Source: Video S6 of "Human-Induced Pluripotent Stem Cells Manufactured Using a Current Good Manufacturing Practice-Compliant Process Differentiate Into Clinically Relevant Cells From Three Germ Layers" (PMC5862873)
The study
The authors take iPSC lines derived from cord blood CD34+ cells and test directed differentiation into cells of the three germ layers. For the cardiac lineage, a near-confluent flat culture on L7 matrix gets the GSK3 inhibitor CHIR99021 (activates Wnt signalling) on days 0-2, then the Wnt inhibitor Wnt-C59 on days 2-4, then medium without either.

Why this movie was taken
It belongs to a test of CHIR99021 dose (2, 4, 6 and 8 µM). It shows line LiPSC-18R on day 14 after treatment with 4 µM; a companion movie shows 2 µM. Single panel of live, unstained cells in transmitted light, with no fluorescent marker; colours are not labels. The methods give a Nikon Eclipse Ti inverted microscope for videos. No clock, label or scale bar is visible in the frames supplied; frame interval and scale are not stated. The file has 920 frames but only about 120 distinct ones, so many are repeats.

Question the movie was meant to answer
On day 14, is there any spontaneous contraction in this culture, and if so, where, how extensive and how regular is it?

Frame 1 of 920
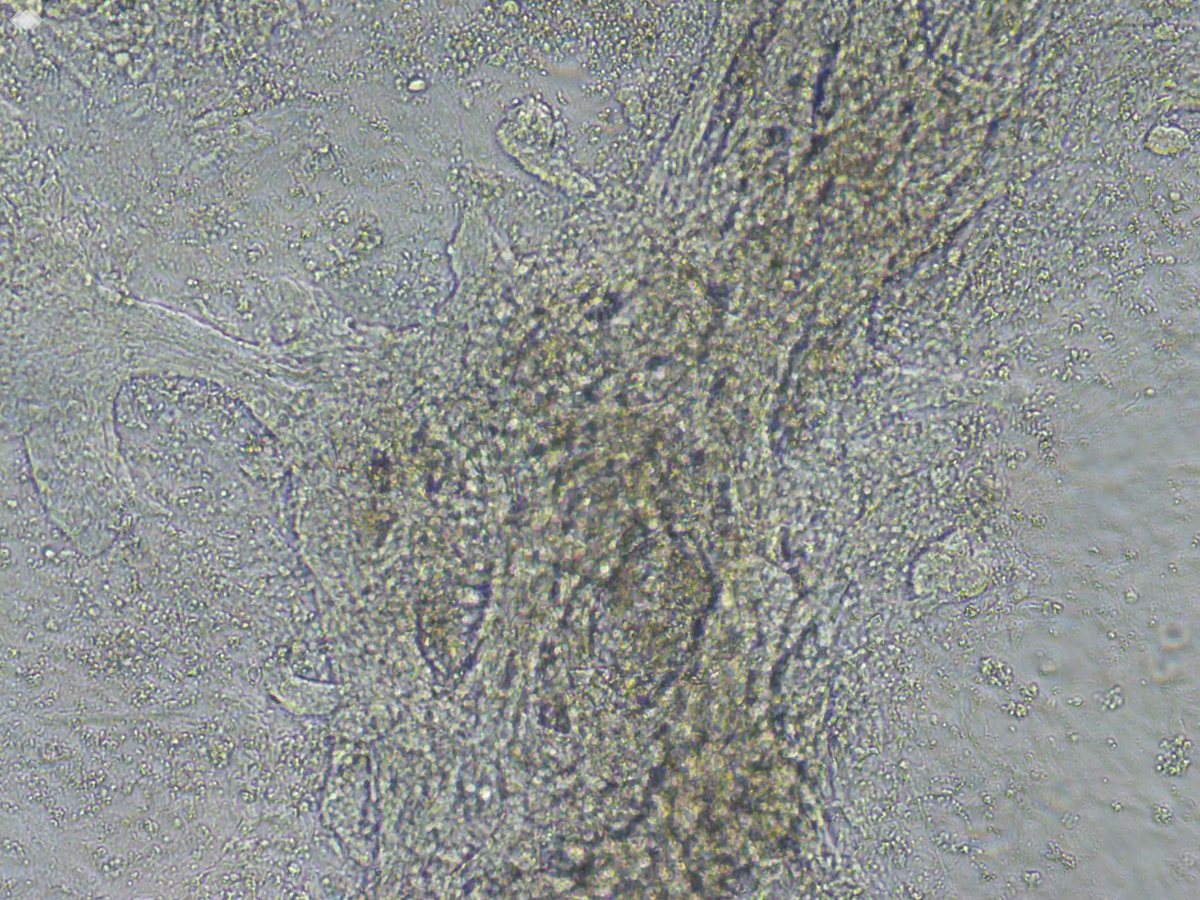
By day 14, this iPSC culture has reorganised from a near-confluent flat sheet into a thick, multilayered ridge of tissue that sends strands into much thinner surroundings. The ridge is dense enough to absorb and scatter light, and its upper arm is drawn into parallel bundles, which suggests cells aligned along a line of tension. Sheet-like strands with smooth, concave edges bridge toward the left, as expected of tissue pulling between anchor points. Rounded cells and granular debris lie around it, probably in part cells lost during differentiation.

In other work, a pulse of Wnt activation by CHIR99021 pushes iPSCs into mesoderm, and blocking Wnt afterwards lets that mesoderm become cardiac. The resulting cardiomyocytes fire spontaneously: membrane currents and calcium cycling through the sarcoplasmic reticulum set the rhythm, calcium lets myosin pull on actin in the sarcomeres, and gap junctions spread each impulse so that neighbours shorten together. Too little or too much CHIR99021 lowers the yield, hence the dose test.

One still frame cannot show contraction, and without a marker the ridge could equally contain fibroblast-like or other stromal cells. The test is whether the ridge shortens and relaxes repeatedly, and whether its strands move with it.

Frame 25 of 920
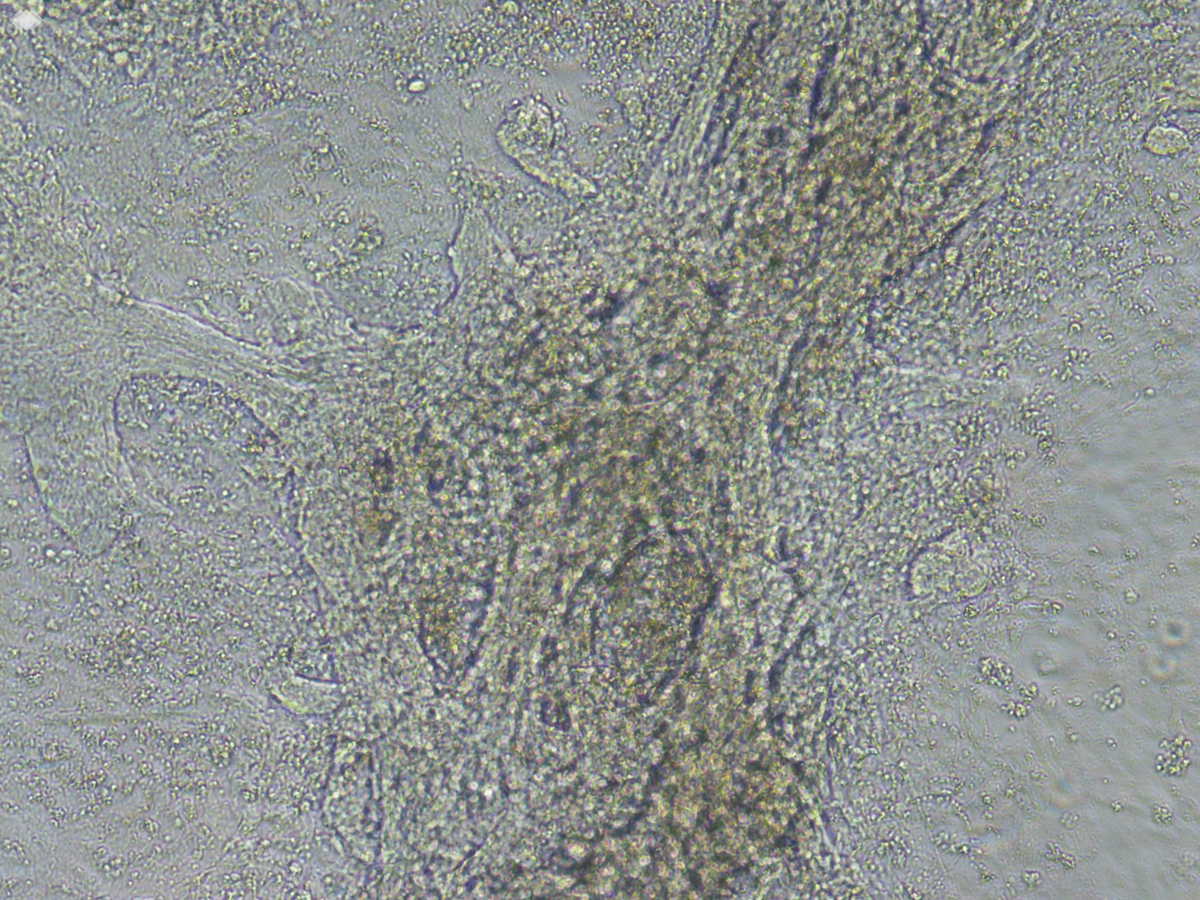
The ridge contracts over this interval, as a whole and not at one spot. The upper arm is drawn down and across toward the core, the left margin and notched left pocket move rightward into the ridge, and the right flank and the dense mass below move leftward. These opposed movements converge on the ridge's long axis, so the tissue is shortening; a stage shift would carry everything one way. The largest displacement, in the upper arm, is about 3-4% of the oval pocket's length, small enough to miss by eye. Cell clumps on the bare ground beyond the right flank hardly move, while the leftward strands are pulled slightly toward the ridge.

Inward pull across several tissue regions together fits electrically coupled cardiomyocytes: probably a shared calcium rise engages their sarcomeres, and the thinner tissue at the edge is dragged along. A slow stromal pull could also converge like this, so the test is whether the ridge now recoils and then pulls again.

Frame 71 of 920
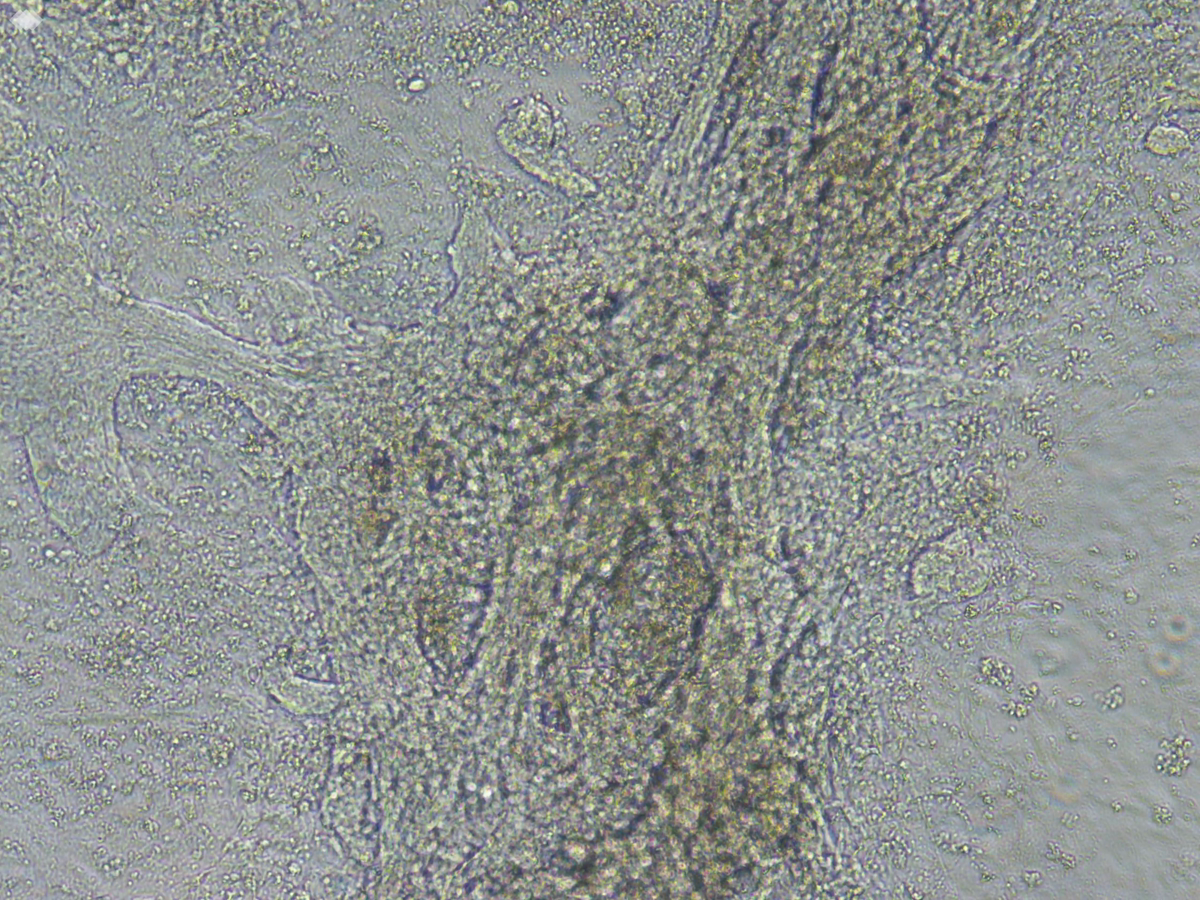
The ridge peaks and then relaxes. It first stays fully shortened, then its parts slide back the way they came: the upper arm moves outward and up, the left margin and left pocket return leftward, and the right flank returns rightward. By the end about 60% of the displacement has been undone, and the slight pull on the leftward strands eases with it. Cell clumps beyond the right flank stay almost still, so a change of stage position is unlikely, and grain shifting sideways and back is hard to blame on focus.

This recoil favours muscle over stromal settling, which would not normally reverse. In cardiomyocytes calcium is pumped back into the sarcoplasmic reticulum, myosin releases actin, and stretched matrix and neighbours restore the tissue's shape. The return is more gradual than the shortening, as expected if calcium removal and elastic recoil set its pace. One contraction and partial relaxation do not yet show a rhythm.

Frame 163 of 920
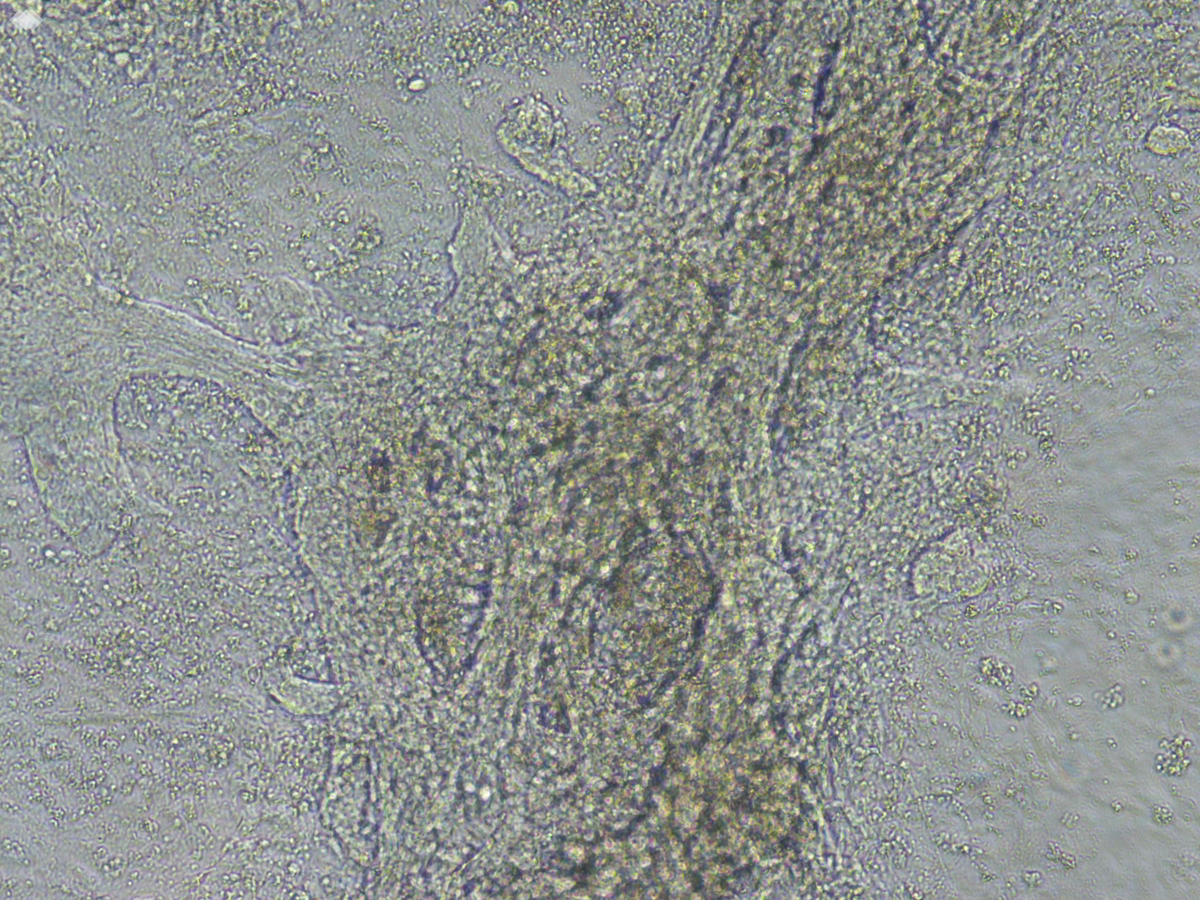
The ridge finishes relaxing and rests. The upper arm, both pockets, the left margin and the right flank drift the last part of the way back over the first half of the interval, then hold still, with the leftward strands also slack. At the very end the dense mass below the oval pocket shifts faintly toward the core, and the left margin and right flank shift even less, while the upper arm hardly moves.

The long tail of the return fits sarcomeres letting go as the last calcium is cleared, with stiff tissue creeping back to its resting shape. The rest that follows is what a beating tissue shows between beats: in other iPSC-derived cardiomyocytes, coupled membrane and calcium clocks bring the cell back to threshold during this pause (PMC13466060). The faint movement at the end may be the start of another contraction in the lower right part of the ridge, but it is close to the limit of what can be followed here.

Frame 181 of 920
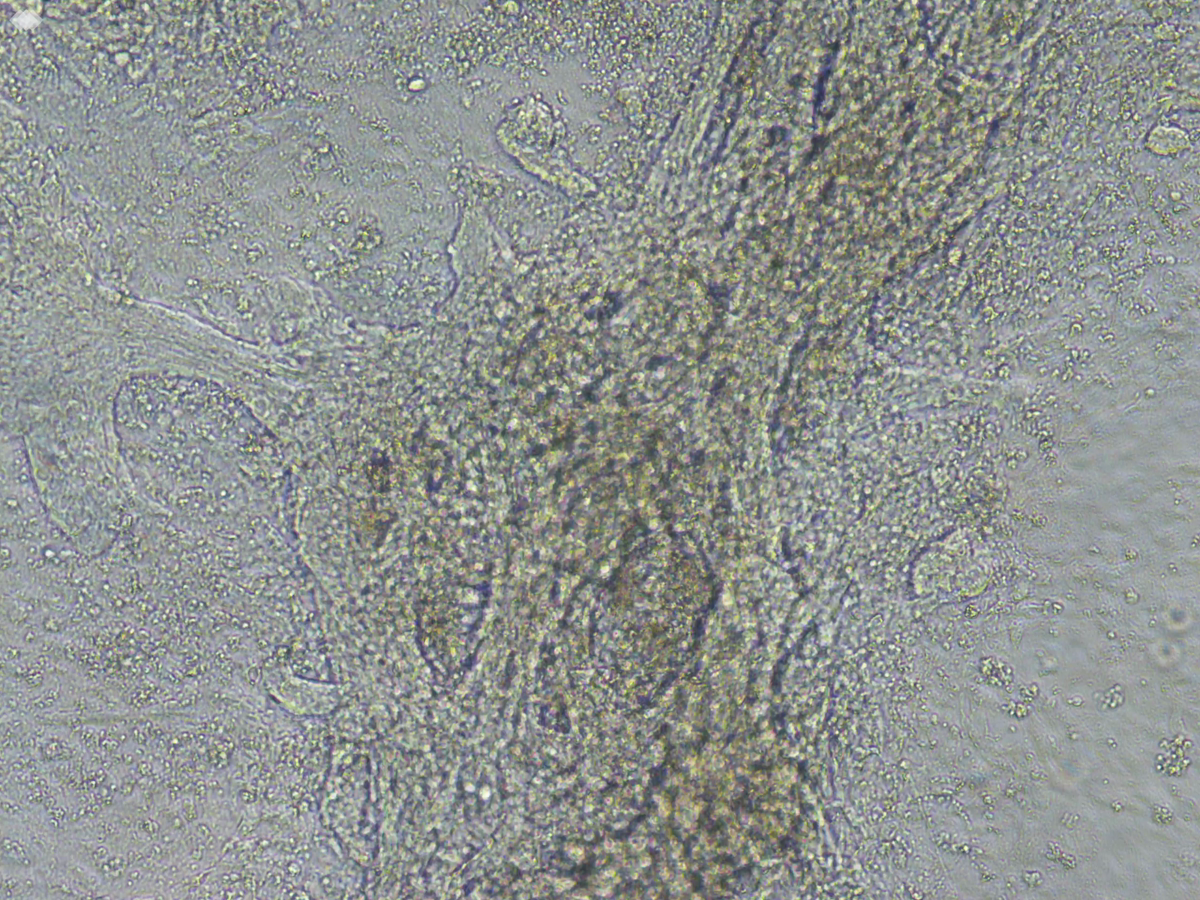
The ridge holds the position it had reached at the end of the last interval: the upper arm, core, left margin and leftward strands do not move further. The faint inward shift of the dense lower mass stays as it was, neither growing nor reversing. The fine grain that differs now does so in thick tissue and bare ground alike, so it is image variation and not cell movement.

This stretch adds little, because it contains no new sampling of the tissue's motion. It leaves the ridge near rest after one complete contraction and relaxation, with at most the first trace of another pull in its lower right part. If coupled cardiomyocytes drive it, most of their sarcomeres are still slack.

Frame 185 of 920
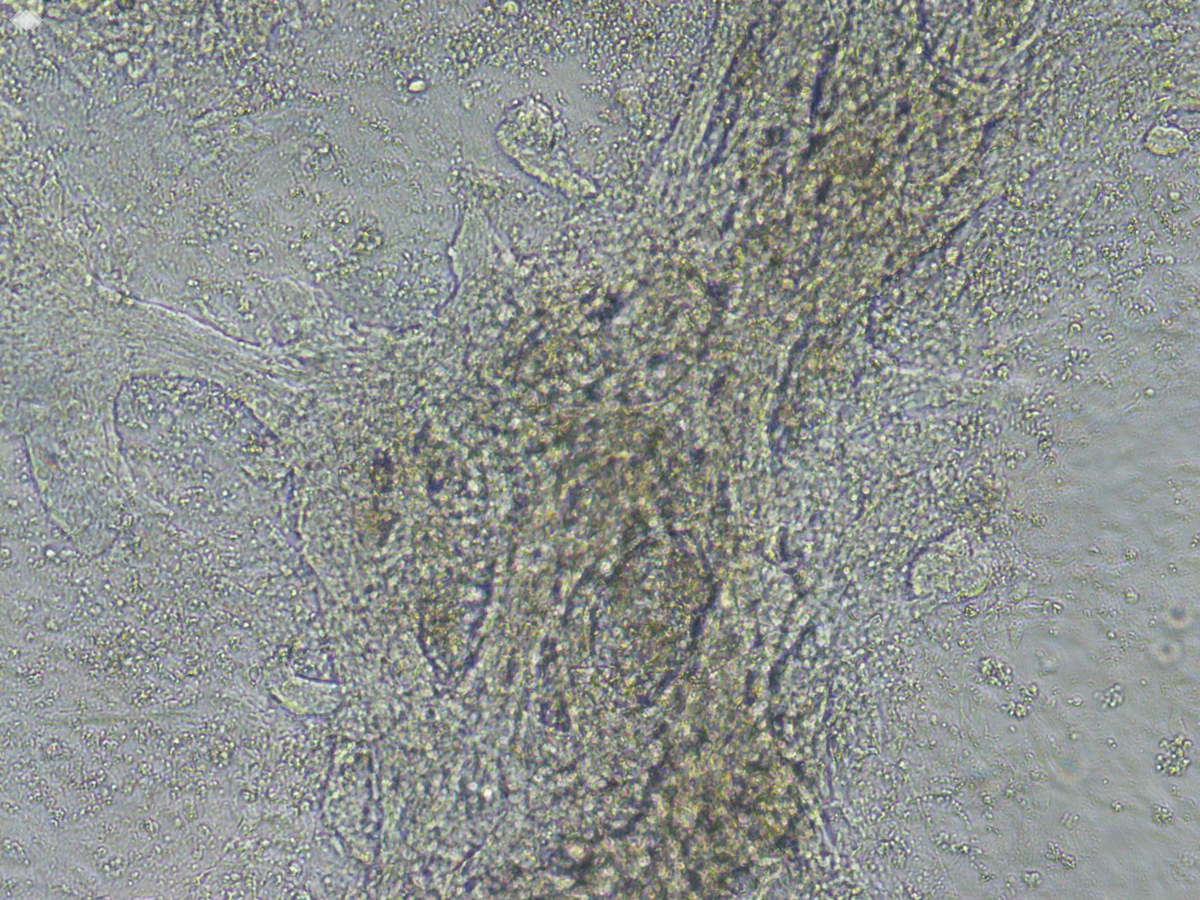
The ridge contracts again, and this time nearly the whole stroke falls inside a few frames. The upper arm is pulled down and across toward the core, the left margin and left pocket move rightward, the right flank and dense lower mass move leftward, and clefts in the upper arm and along the right flank deepen. About 85% of the full displacement has been reached. The leftward strands are tugged slightly toward the ridge, while cell clumps beyond the right flank stay put.

The same regions move in the same directions as in the first contraction, and after a full relaxation, so this is a second beat. Distant parts moving within one sampled step suggest a coupled network of cardiomyocytes: probably an impulse passes through gap junctions, calcium is released and sarcomeres shorten across the ridge. The lower mass and right flank are closest to their full excursion, the pockets and upper arm a little behind, so the pull may start low on the right; the sampling is too sparse to call that conduction.

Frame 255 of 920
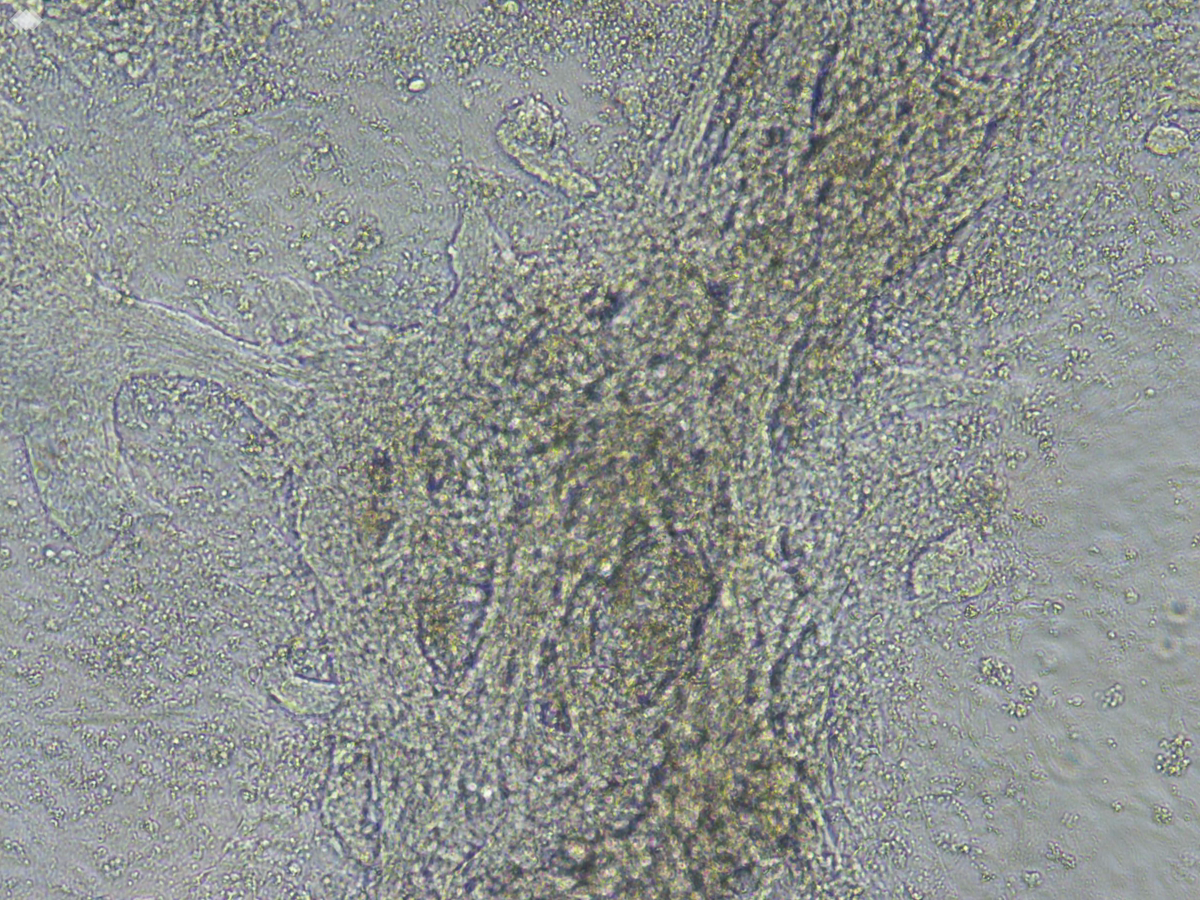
The ridge completes its second contraction and then begins to relax. The upper arm and both pockets travel the last part of the way inward early in the interval, which brings the ridge to the same peak as the first beat. It holds near that peak, then eases: by the end the upper arm, left margin, pockets and right flank have returned about half way, and the leftward strands slacken with them.

The dense lower mass and right flank release first and the upper arm and pockets later, the same order in which they tightened. That fits cardiomyocytes clearing calcium in turn, or stiff tissue passing the load along; the images cannot separate these. Contraction took little more than one sampled step and the return is already taking longer. In other cardiac cells this slower phase reflects calcium being pumped back into the sarcoplasmic reticulum while stretched matrix pulls the sarcomeres out again.

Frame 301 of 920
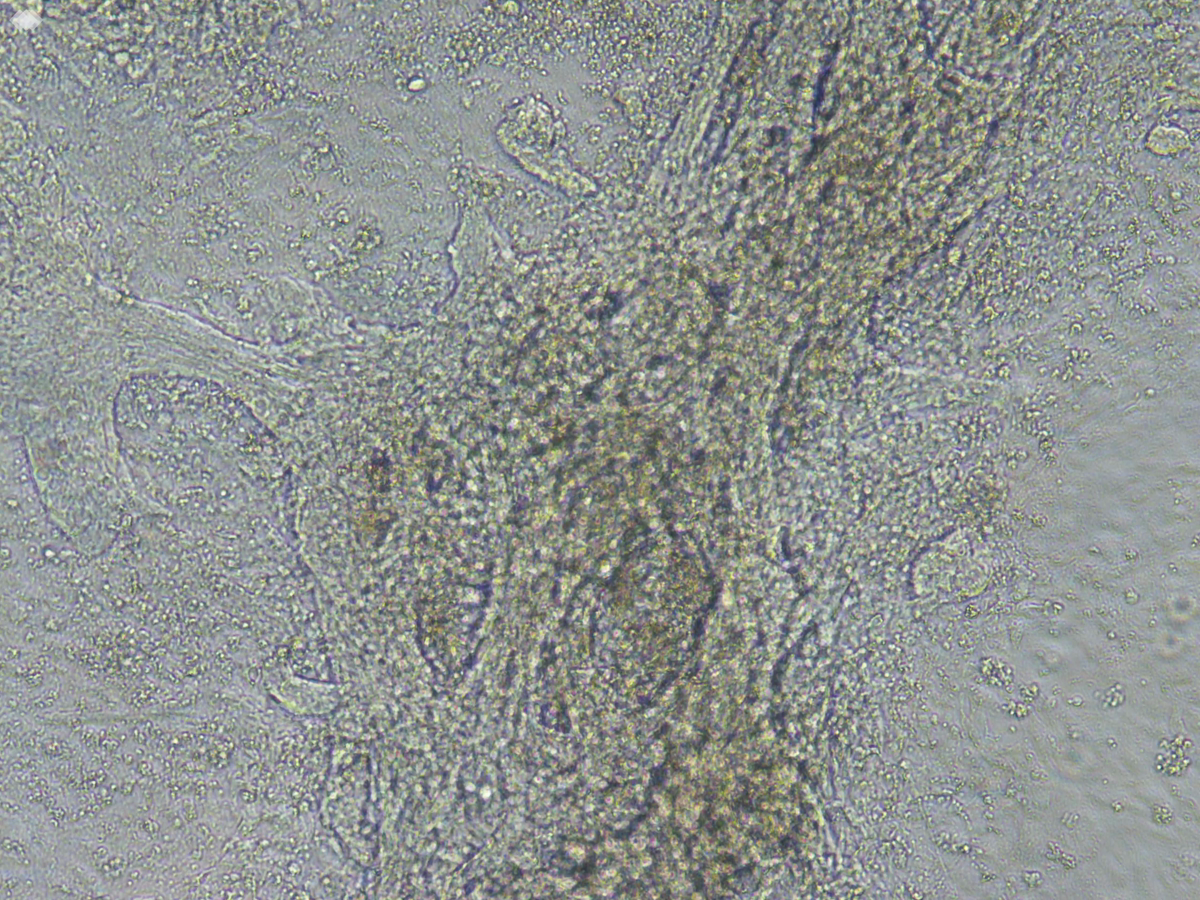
The ridge continues to relax and comes close to rest. The upper arm slides back outward and up, the left margin and left pocket return leftward and the right flank rightward, until only about a tenth of the second contraction remains. The clefts that look sharper along the way are tissue layers sliding back, not tightening. The leftward strands, which had been tugged toward the ridge, are slack again, and cell clumps beyond the right flank have hardly moved.

Two contractions of equal size have now each been followed by a nearly complete return. That is how beating muscle behaves and is hard to explain by stromal cells, which hold tension, or by focus change, which would not carry opposite sides of the ridge toward each other and back. Cardiomyocytes remain the likely source, though no marker confirms them.

